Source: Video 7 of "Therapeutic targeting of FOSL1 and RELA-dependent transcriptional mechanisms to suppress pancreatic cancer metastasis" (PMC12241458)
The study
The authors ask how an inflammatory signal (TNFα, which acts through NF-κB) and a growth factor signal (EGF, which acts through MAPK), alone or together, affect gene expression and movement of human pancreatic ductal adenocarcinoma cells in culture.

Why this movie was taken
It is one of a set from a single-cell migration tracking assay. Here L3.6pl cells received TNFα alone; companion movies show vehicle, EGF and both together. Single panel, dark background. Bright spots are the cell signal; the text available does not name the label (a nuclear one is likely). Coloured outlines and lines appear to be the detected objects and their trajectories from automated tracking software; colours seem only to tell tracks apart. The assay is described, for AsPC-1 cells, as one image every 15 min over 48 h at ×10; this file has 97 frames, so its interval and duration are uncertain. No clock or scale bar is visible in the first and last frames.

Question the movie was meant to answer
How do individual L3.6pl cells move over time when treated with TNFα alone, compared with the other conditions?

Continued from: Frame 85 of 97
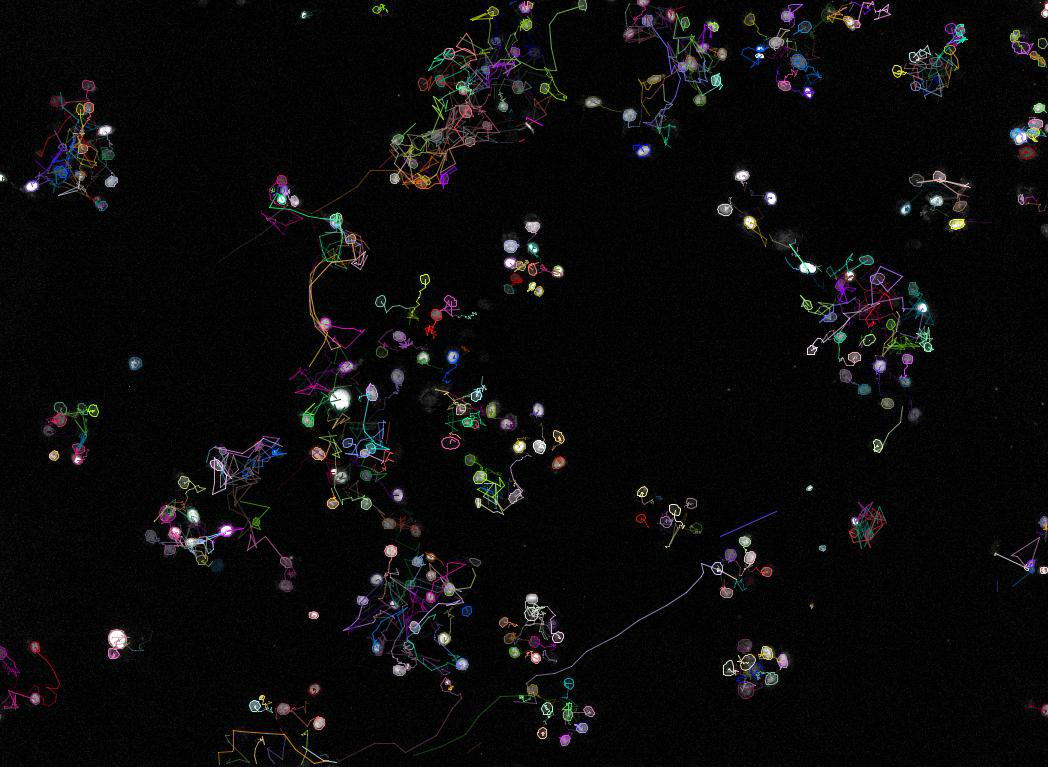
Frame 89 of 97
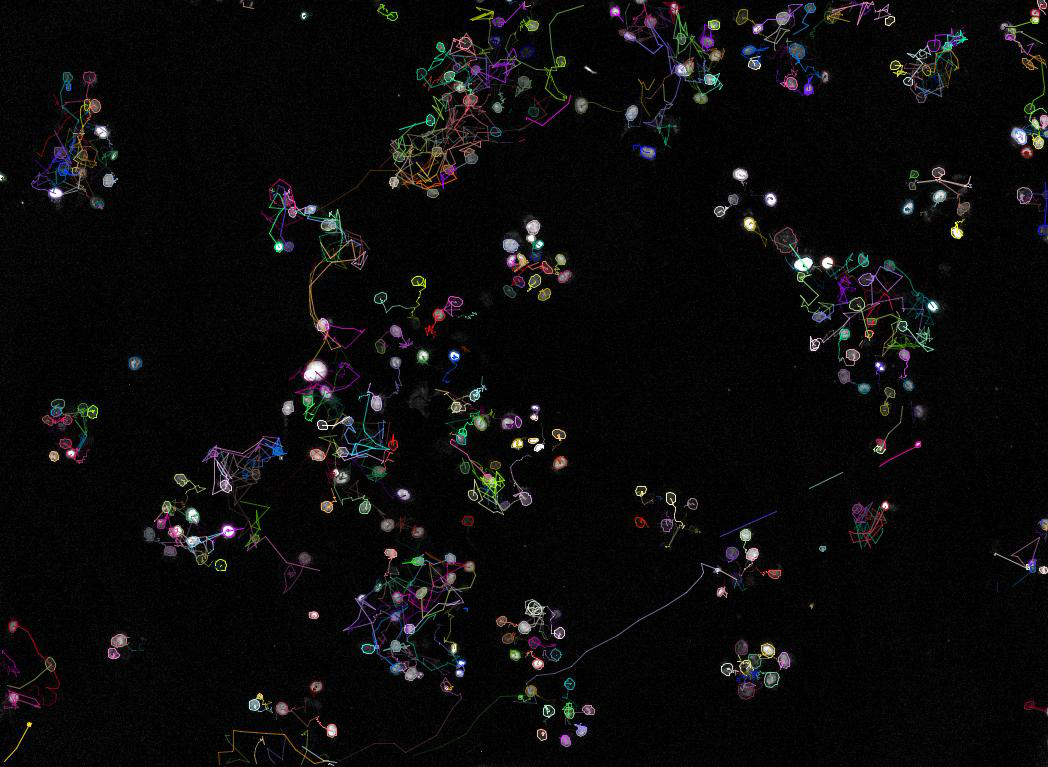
Related L3.6pl cells are again dividing almost together. In the small group right of centre, three bright neighbours start to split by frame 88 and form tightly spaced compact pairs by frame 89, as expected for separating chromatin. Above the right-hand colony, the first member of a four-cell cluster condenses at frame 87 and is two by frame 88.

At the right-hand colony's upper margin, the elongated bright signal does not separate into daughters. A second bright, rounded body appears beside it at frame 89, probably from the colony side, so a gathering clump of rounded cells fits better than mitosis.

Two cells leave the upper-left colony side by side over frames 87-89, heading away from it and across the travellers' course. Short-range crawling explains this better than flow, perhaps with adhesion holding them together.

The slender traveller passes below the right-hand colony without changing heading and receives two separate tracks, while another enters at the bottom-left corner on a steeper course. Drift remains likely.

The large, intense signal moves to the lower colony's upper edge, still undivided, favouring a loosely attached rounded cell or clump. Below the left-hand colonies, the dim visitor passes to the other side of the lone cell at frame 86 and is gone by frame 87, while the lone cell starts to wander.

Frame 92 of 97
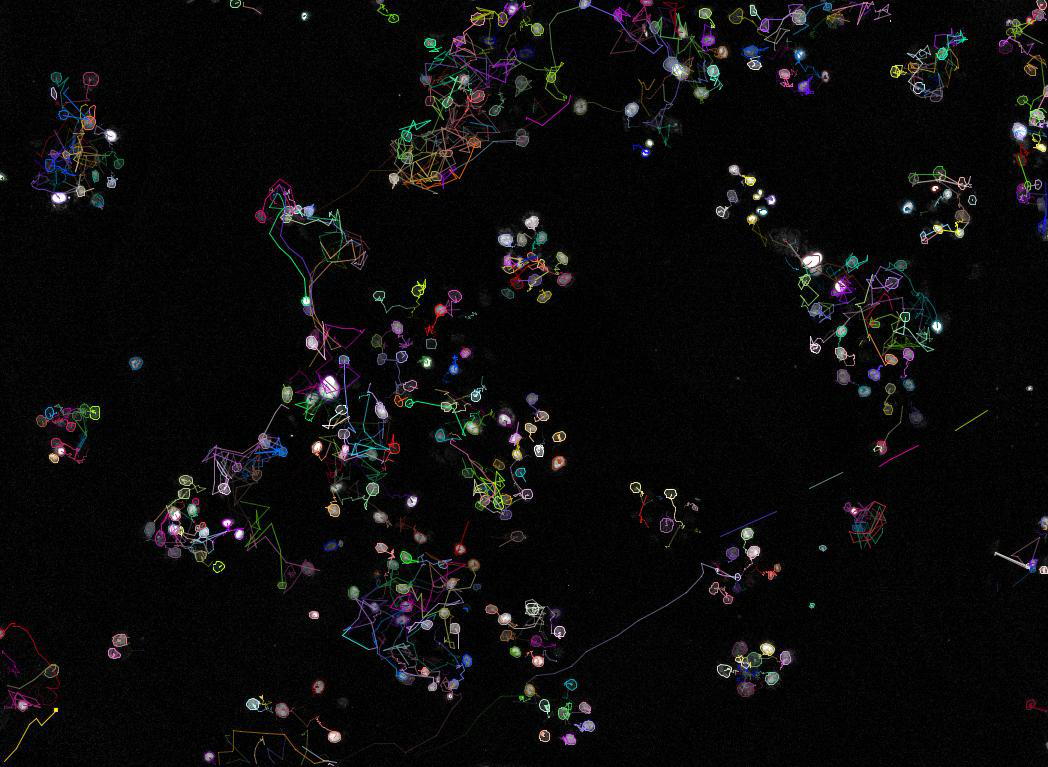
The shared corridor between the left-hand colonies carries traffic again. The two cells that left the upper-left colony stay together as they curve onto the earlier path, shift from side by side to nearly one behind the other, and approach the lower colony's upper edge by frame 92. Repeated use in both directions supports crawling along a matrix trail or through residual contacts, although neither is visible.

Relatives divide together again. In the cluster above the right-hand colony, where one of four cells had already divided, the other three follow: the uppermost is two at frame 91 and the remaining pair have split by frame 92, leaving about eight small signals. All four thus divide within about five frames. A bright cell in the lower-left colony also becomes two. Right of centre, the recent daughters dim, enlarge and spread, fitting chromatin decondensation after mitosis.

The slender traveller probably passes the right-hand colony on its old heading, fitting drift, while the bottom-left one follows a zigzag, so steady flow explains it less well. The large, intense signal moves back into the lower colony undivided.

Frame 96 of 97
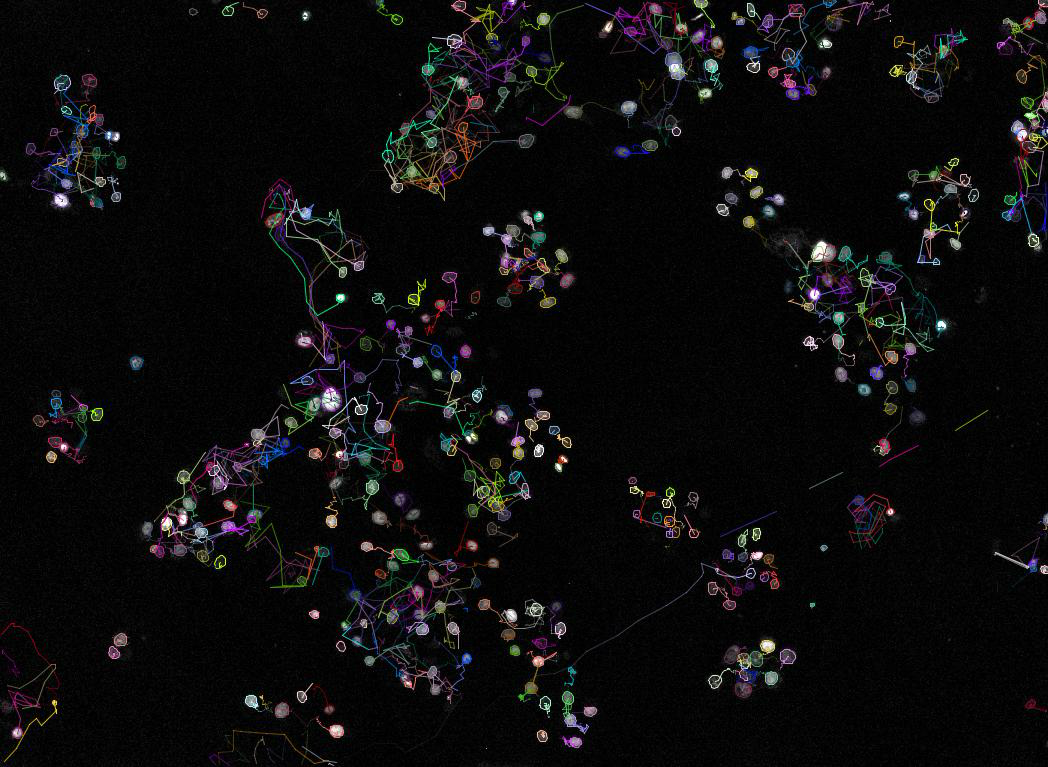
The corridor pair separates instead of entering the lower colony together: one cell slows at its upper edge, while its partner veers sideways at about frame 94 and then stays almost still. This weakens the suggestion that adhesion held them together, but fits crawling cells that repolarise or stall on meeting neighbours. Another lone cell crosses from the gap to the large lower colony's upper margin by frame 96, again off the travellers' heading.

Division continues nearby. A bright cell above the large lower colony becomes two compact signals at frame 93, which enlarge and dim by frame 96, as expected when daughter chromatin decondenses. A few other cells in the central colony split similarly. The three-cell group right of centre roughly doubles, and the recent daughters above the right-hand colony enlarge and spread.

The bottom-left traveller has stopped. Near the end, TNFα-treated cells have grown mainly as merging colonies with brief excursions; only the companion movies can show whether TNFα caused either behaviour.

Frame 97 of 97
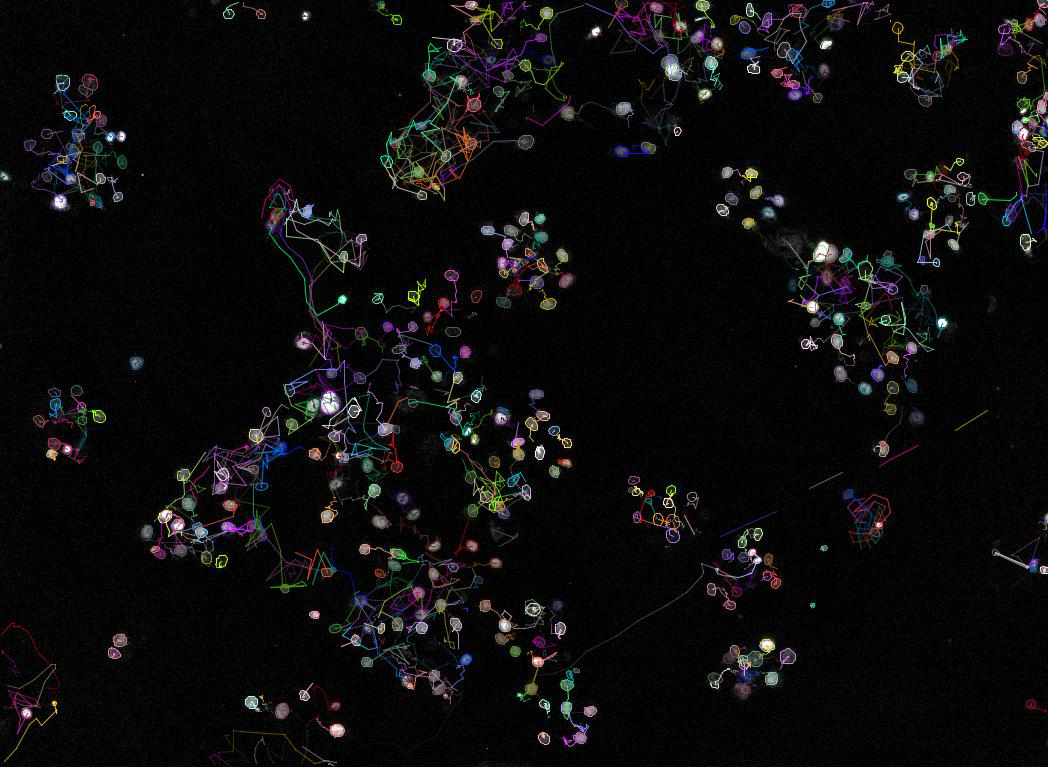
The L3.6pl cells end the movie mostly in place. The corridor cell that veered aside remains stalled, its former partner stays at the lower colony's edge, and the large, intense signal is still undivided. One frame is too short to show a new trend.

Small local steps continue. Two cells in the gap between the lower-left and large lower colonies each shift by about a nucleus or more, probably crawling, although their zigzag tracks make identity swaps possible. Below the right-hand colony, the two cells with looping tracks change position again but stay near each other, so movement need not produce dispersal. A new long link at the far-right colony is probably false.

Overall, under TNFα these cells proliferate, probably held together by cell-cell adhesion, and make brief excursions between colonies. Several of the straightest long paths look like drift, and the vehicle and EGF movies contain straight travellers on a similar heading, so these need no TNFα. The vehicle cells also grow as colonies, but visibly tighter ones that rearrange less. More local movement is therefore the better candidate for a TNFα effect, although NF-κB activity is not visible here.

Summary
L3.6pl cells treated with TNFα proliferated mainly as cohesive colonies, with short excursions between them. Starting pairs, probably sisters, became fours in many places by frames 25-37. One pair above centre became four over frames 21-24, eight over frames 52-61 and roughly twice that by the end. Divisions about 30 frames apart would mean a cycle near 8 h at 15 min spacing, so about 30 min per frame (48 h in all) is more plausible. Bright, compact signals repeatedly split, then enlarged and dimmed, as expected if a nuclear label follows chromatin condensing and decondensing. Most daughters stayed beside relatives, probably held by cell-cell junctions, and colonies merged through growth and local crawling from about frame 49. The clearest active movement was between the left-hand colonies: two cells crossed over frames 70-79, one returned at frames 80-83, and another pair set out at frames 87-92, then separated. Straighter travellers mostly shared one heading, suggesting drift. Two large, bright signals, in the lower colony from frame 78 and at the right-hand colony from frame 85, never divided and may be clumps of rounded or dying cells. In other work, TNFα activates NF-κB, which can change adhesion and matrix genes, but neither NF-κB nor adhesion is visible here.

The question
The movie answers the question partly, and its companions help. Under TNFα alone, most L3.6pl cells stay near their relatives, with frequent local rearrangement and little sustained dispersal (frames 1, 37, 74 and 97), while a minority make short excursions (frames 70-92). Compared with vehicle, the cells rearrange more. Steps longer than about half a nucleus make up about 11% of frame-to-frame nuclear displacements in the first third and 18-19% later, against 6% falling to 4% in vehicle, 12-13% falling to 7% with EGF, and 16% rising to 26-28% with both. So TNFα alone looks able to loosen or mobilise cells, most clearly in the later two-thirds, but less than the combination. This is one field per condition, the combination field starts about twice as dense, and divisions and linking errors contribute to the steps, so it is suggestive only. The longest paths (for example frames 13-49 and 68-92) are poor evidence: the vehicle and EGF movies contain straight travellers on a similar heading. Cell number rose severalfold in every movie, with no consistent difference between TNFα and vehicle.

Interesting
1. Neighbouring relatives often divide almost together (frames 52-61, 87-92). They may inherit similar cell-cycle timing, as sister leukaemia cells do (correlation 0.85 in cycle duration, PMC6303304), or a local signal may align them. I am fairly confident of the clustering, less of its cause. Lineage tracing with a FUCCI reporter, compared with unrelated neighbours at equal density, would test this.

2. Cells reuse one curved corridor in both directions (frames 70-92), and the return takes only three to four frames. A deposited matrix trail, thin cell contacts or a substrate groove could guide them, and recoil of a stretched tether could speed the return. I am confident of the repeated path but unsure of the guide. Phase-contrast imaging, actin labelling and fibronectin staining would distinguish these, followed by blocking integrins.

3. A few lone cells, including one beside the left-hand colonies, neither divide nor travel throughout, while others proliferate. The vehicle movie also contains such a cell, so TNFα need not be the cause. They could be quiescent, senescent or dead. I am confident of the behaviour, not the state. Viability dyes, cleaved caspase-3, Ki-67 and senescence staining, alongside vehicle, would test this.

